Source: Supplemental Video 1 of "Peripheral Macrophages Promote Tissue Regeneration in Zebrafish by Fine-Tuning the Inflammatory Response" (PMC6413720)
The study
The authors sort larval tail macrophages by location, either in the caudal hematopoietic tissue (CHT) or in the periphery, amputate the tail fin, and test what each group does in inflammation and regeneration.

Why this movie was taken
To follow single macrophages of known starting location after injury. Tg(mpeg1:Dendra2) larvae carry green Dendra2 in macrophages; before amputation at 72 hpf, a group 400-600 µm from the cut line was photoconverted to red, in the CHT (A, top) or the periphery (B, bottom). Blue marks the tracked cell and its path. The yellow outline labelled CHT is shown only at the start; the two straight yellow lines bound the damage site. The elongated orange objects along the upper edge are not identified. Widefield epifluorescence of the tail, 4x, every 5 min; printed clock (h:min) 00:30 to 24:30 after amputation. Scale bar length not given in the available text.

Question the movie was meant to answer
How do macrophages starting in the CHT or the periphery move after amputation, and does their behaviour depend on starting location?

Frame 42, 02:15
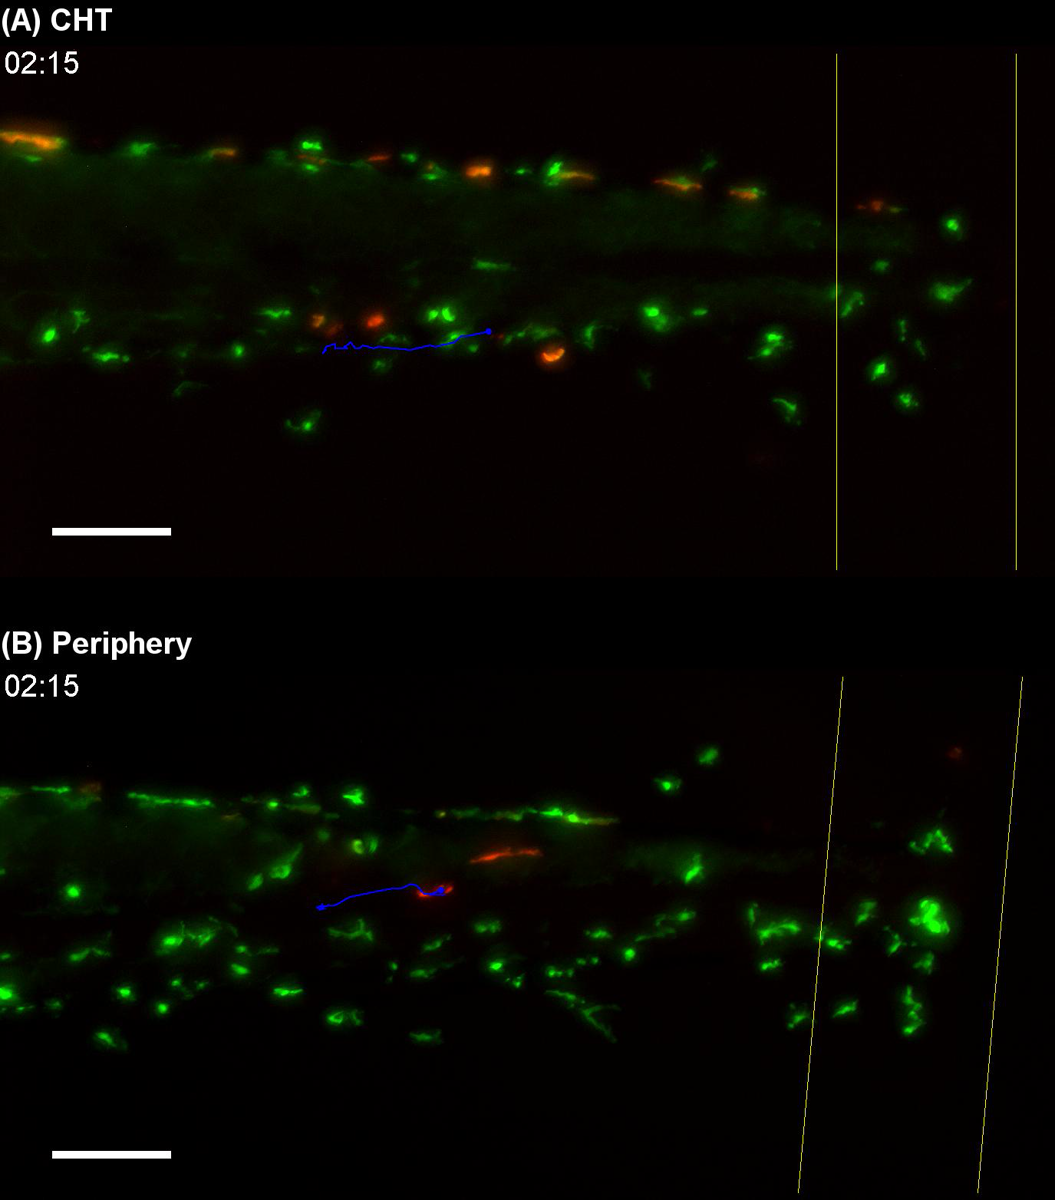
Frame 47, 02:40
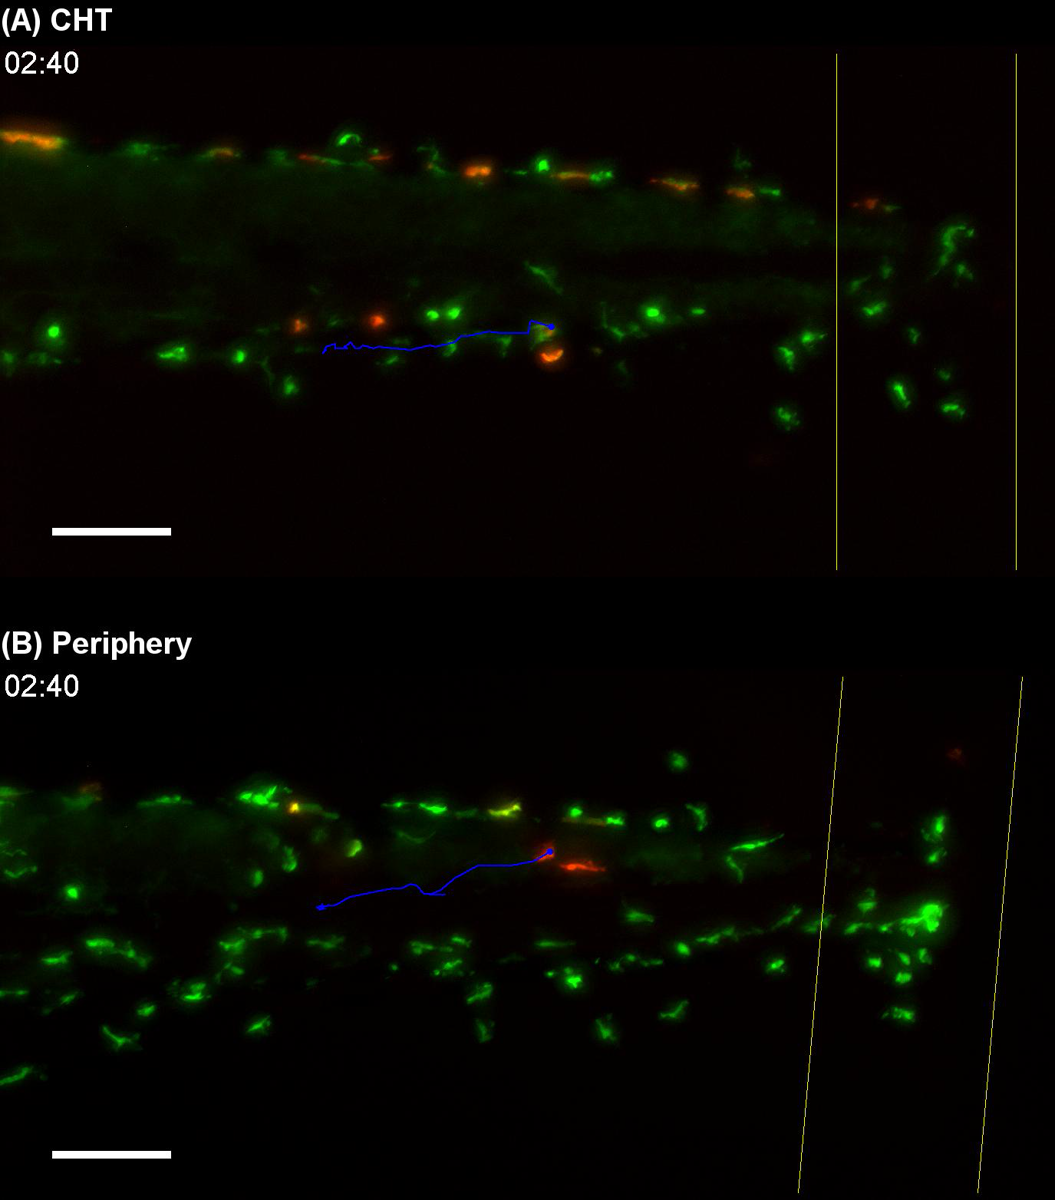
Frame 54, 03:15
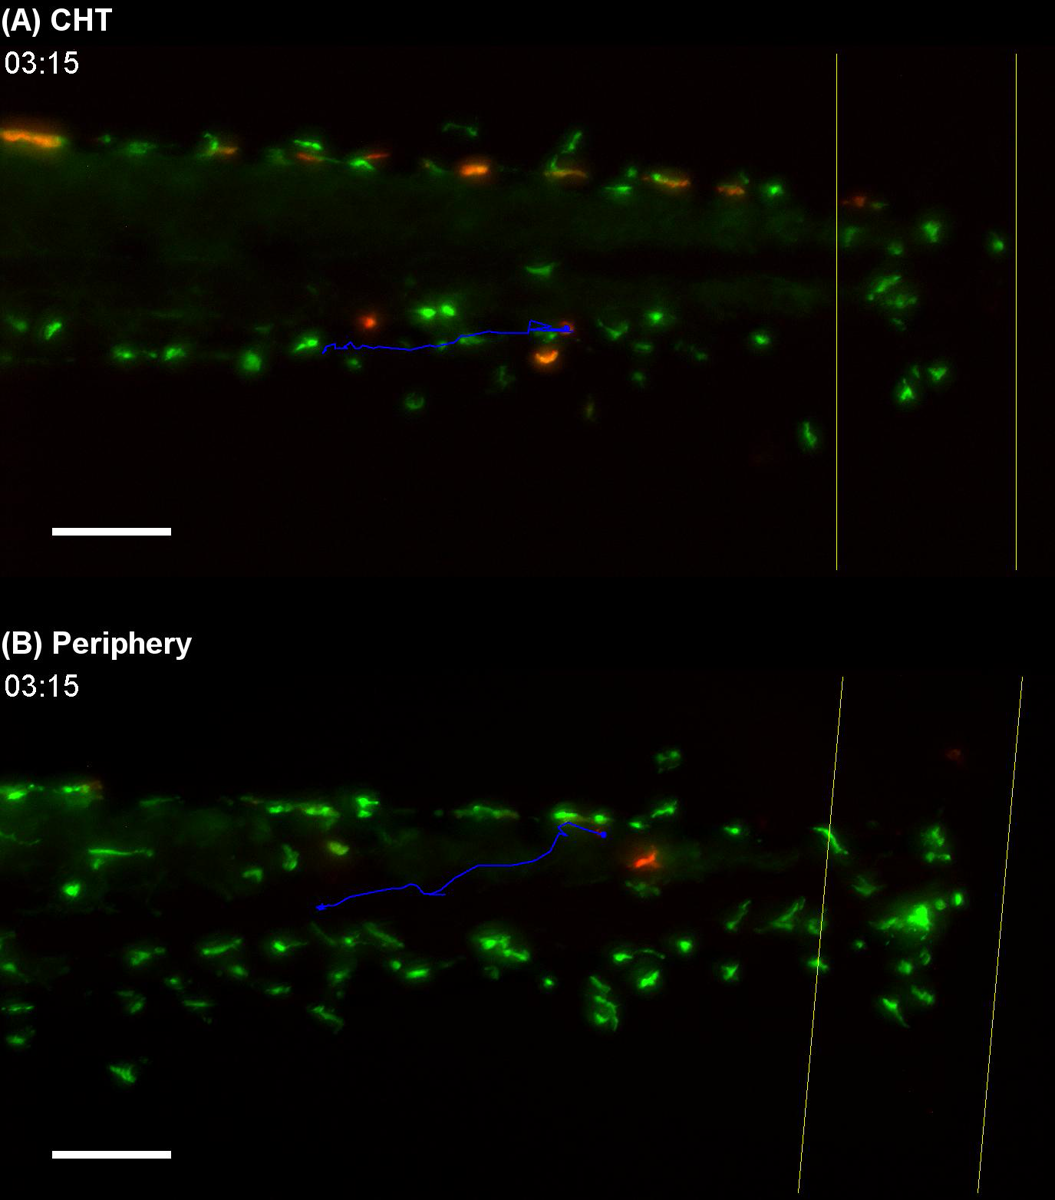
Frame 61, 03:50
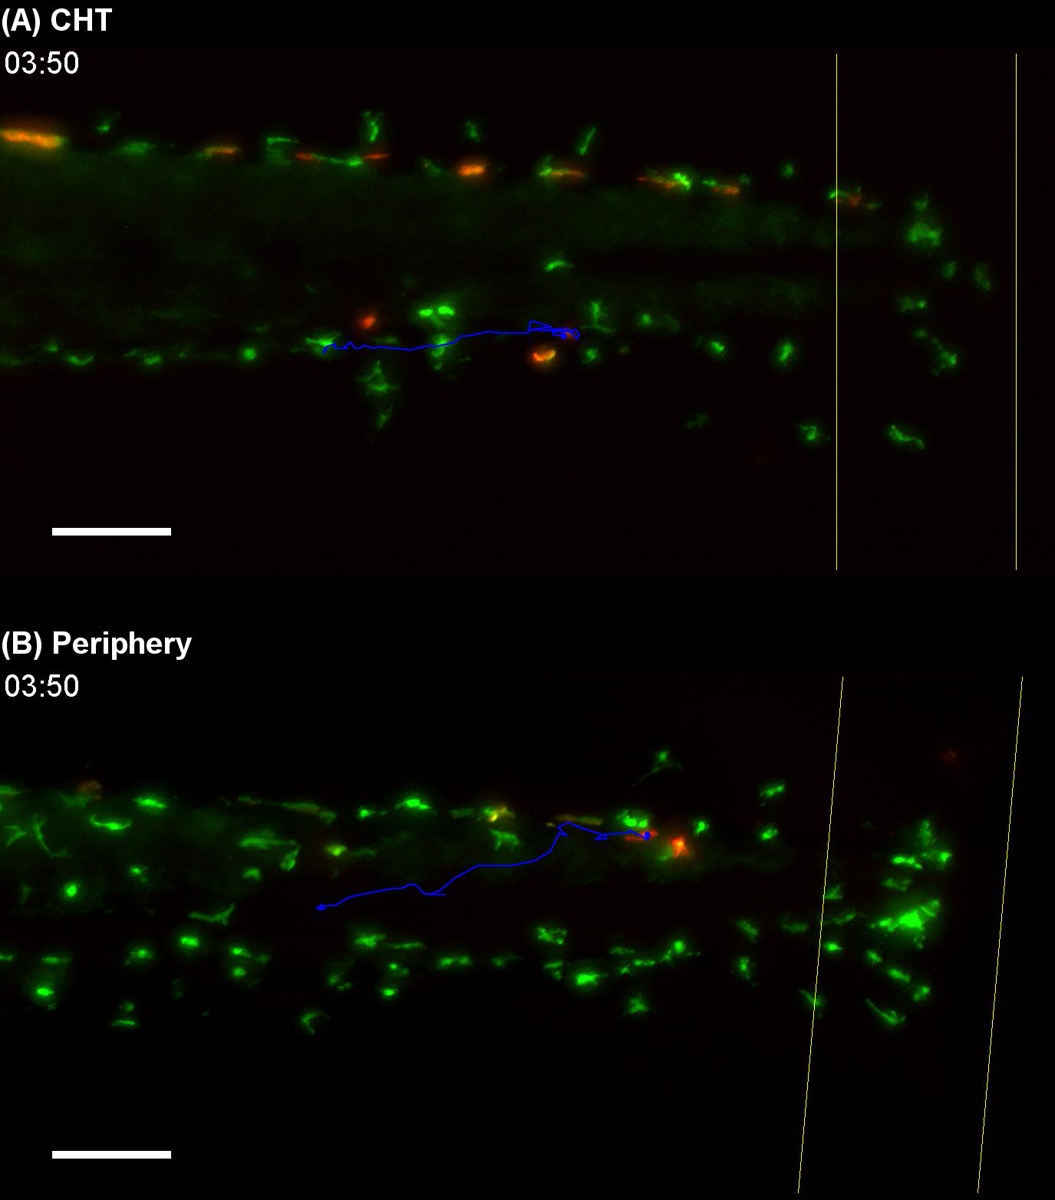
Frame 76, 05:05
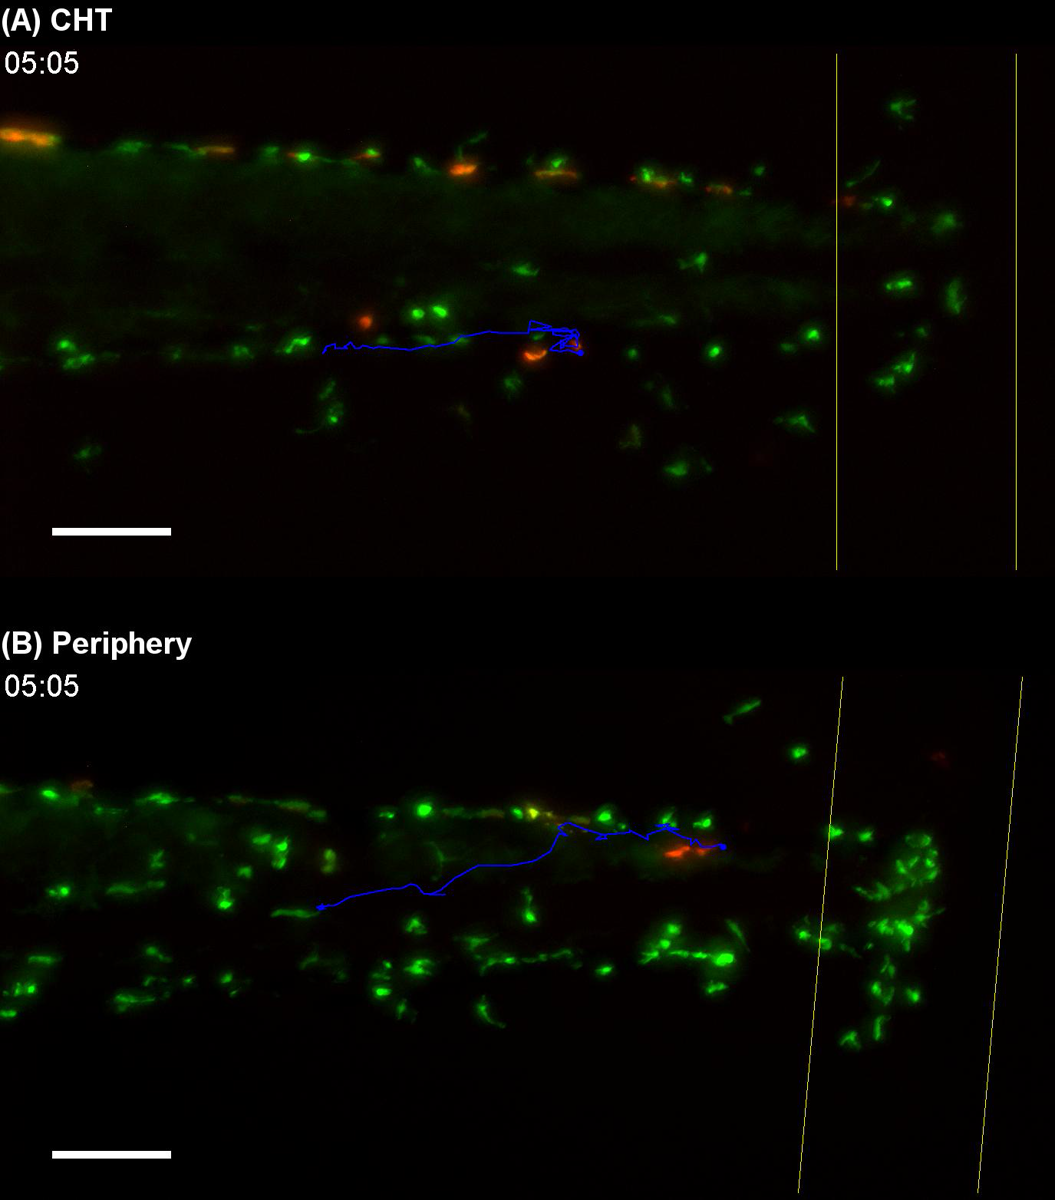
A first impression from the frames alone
The CHT macrophage stalls near an immobile crescent and leaves as the crescent shrinks away. Seen: the tracked cell reaches the crescent by about 02:25, knots its path just beyond it, and leaves by 06:10. The crescent is large and bright at 03:50, dimmer and smaller between 05:05 and 06:00, and only a small spot by 06:50-07:15. Several elongated objects on the dorsal edge keep much more of their signal, and one stays bright to 24:30, so uniform bleaching is a poor explanation. The notes treated the crescent as probable pigment and said no surrounding change accompanied the cell's release; the crescent's decline is a candidate change. Inference: the crescent may be a dying or rounded converted cell being cleared, with the macrophage held by corpse handling until it is consumed. Macrophages carrying both Dendra2 forms appear nearby from about 03:00, which would fit uptake. The path knot lies slightly past the object, so contact is not shown.

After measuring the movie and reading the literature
Fading pigment-line spot beside a pausing macrophage
One macrophage heading for a cut fish tail lingered for about three and a half hours beside a glowing spot that faded meanwhile, but two of seven similar spots along the opposite edge faded on the same schedule and the cell's tracked point almost never touched it, so a dying cell being eaten is not supported.

No test in this movie can say what the crescent is: there is no brightfield, death marker or spectrum. What can be tested is whether its fading is special, whether the macrophage touches it, and whether release follows its loss.

The stall is real. In the one CHT cell tracked, it lasts from frame 44 to 88 and is the tightest confinement before arrival: radius of gyration 14.7 um over 44 frames, against at least 32.1 um in any other window clear of the stall. The fade is real too: red falls to 0.70 by frame 61, 0.22 by 87 and 0.04 by 130, with green alongside.

Their link is not supported. Two of seven dorsal objects, with no tracked cell nearby, halve at frames 68 and 75 against 78 for the crescent (seen). Against this, five of seven fade later or not at all, including the one nearest in position along the tail, so the first reader was partly right. The tracked point comes within 5 um of the crescent in 1 of 44 frames. The crescent fades at -0.70 per hour before departure and -0.58 after it. The fade does accelerate during the stall, but so do the two matching dorsal objects.

Clearance by other macrophages is harder to dismiss. They overlap the crescent in 5 of 44 frames during the stall and 0 of 23 before. Yet visits do not predict fading: one dorsal object visited in 4 of 44 frames fades fast, while one visited in 25 of 44 fades slowly.

I infer pigment-line autofluorescence or reflection. In one accidentally back-lit frame the dorsal objects lie on a dark band and the crescent at the lower edge of another; brightfield figures show such lines. Its colour is close to the redder dorsal objects, but converted macrophages overlap it as well; the argument against a converted macrophage is that cells between it and the conversion spot are mostly plain green. Bleaching, pigment movement and shading are not separated. Yellowish macrophages nearby do not require uptake, since intermediate colours exist at the conversion spot from the start.

The passages and figures I opened in the source paper do not mention the crescent or the pause. In flies, uncleared corpses can distract macrophages from wounds, so the proposed idea has precedent; this movie adds no evidence for it in fish. What remains is one unexplained pause beside one fading, probably pigment-associated object.

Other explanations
1. Dying cell handled and eaten by the tracked macrophage (about 5%). For: overlap in time, tight stall, rounded shape. Against: within 5 um in 1 of 44 frames; no rise in red around the tracked point (about 17,000 at f44-46, 3,000-9,000 at f82-90, crude because the blue dot hides the cell); fading continues after it leaves.
2. Dying cell or debris cleared by other macrophages (about 10%). For: green macrophages overlap the crescent in 5 of 44 frames during the stall and 0 of 23 before (f80). Against: macrophage visits do not predict fading: d755 4 of 44 and fades fast, d673 32 of 44 and fades fast, d564 25 of 44 and d300 18 of 44 yet fade slowly. Because macrophages also visit the two matching dorsal objects, these do not exclude clearance. Yellowish macrophages near the crescent from about f46 need not be uptake: intermediate colours already exist at the conversion spot by f21-40 (R/G 0.38 at x 349).
3. Uniform bleaching alone: rejected, d467 persists. Object-dependent bleaching remains part of the best explanation.
4. Depth or focus change at the crescent (about 5%): neighbouring macrophages stay sharp, but a local shift is possible.
5. Macrophage held by a living pigment cell (about 5%): contact not shown.
Remainder about 5%.

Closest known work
Nearest: PMC6516643 (opened at matching passages): in Drosophila embryos uncleared apoptotic cells can distract macrophages from wounds; it cites Moreira et al. 2010 (not opened) for corpse clearance taking precedence over dispersal. Same: the idea the first reader proposed. Differs: verified apoptosis and interaction there; neither here. What would be new is only a vertebrate CHT example, which this movie does not show.
PMC4912690 (opened at passages): fly macrophages leave the midline for a corpse and return after engulfment.
PMC8060507 (opened at passages): competing cues in fly macrophages; background.
PMC7479939 (opened at passages): macrophage-dependent signalling between zebrafish pigment cells; background.
Pigment autofluorescence searches gave no direct match; PMC3368913 (not opened) reports fluorescent chromatophores changing fluorescence in a reef fish.

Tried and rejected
First intensity script ran out of memory. Dot detection by opening failed; replaced by a disk filter on blue gained and lost, checked by eye on the drawn path, with a few possible misplacements in the knot. The first dorsal measurement was affected by crossing macrophages, so it was redone with green bleed removed. The box d880 was dropped: the object shifts left toward the yellow line, so its sudden loss at f50 is unreliable. B590 gave no stable object. My earlier statement that the pause is ordinary wandering was withdrawn after the confinement test.

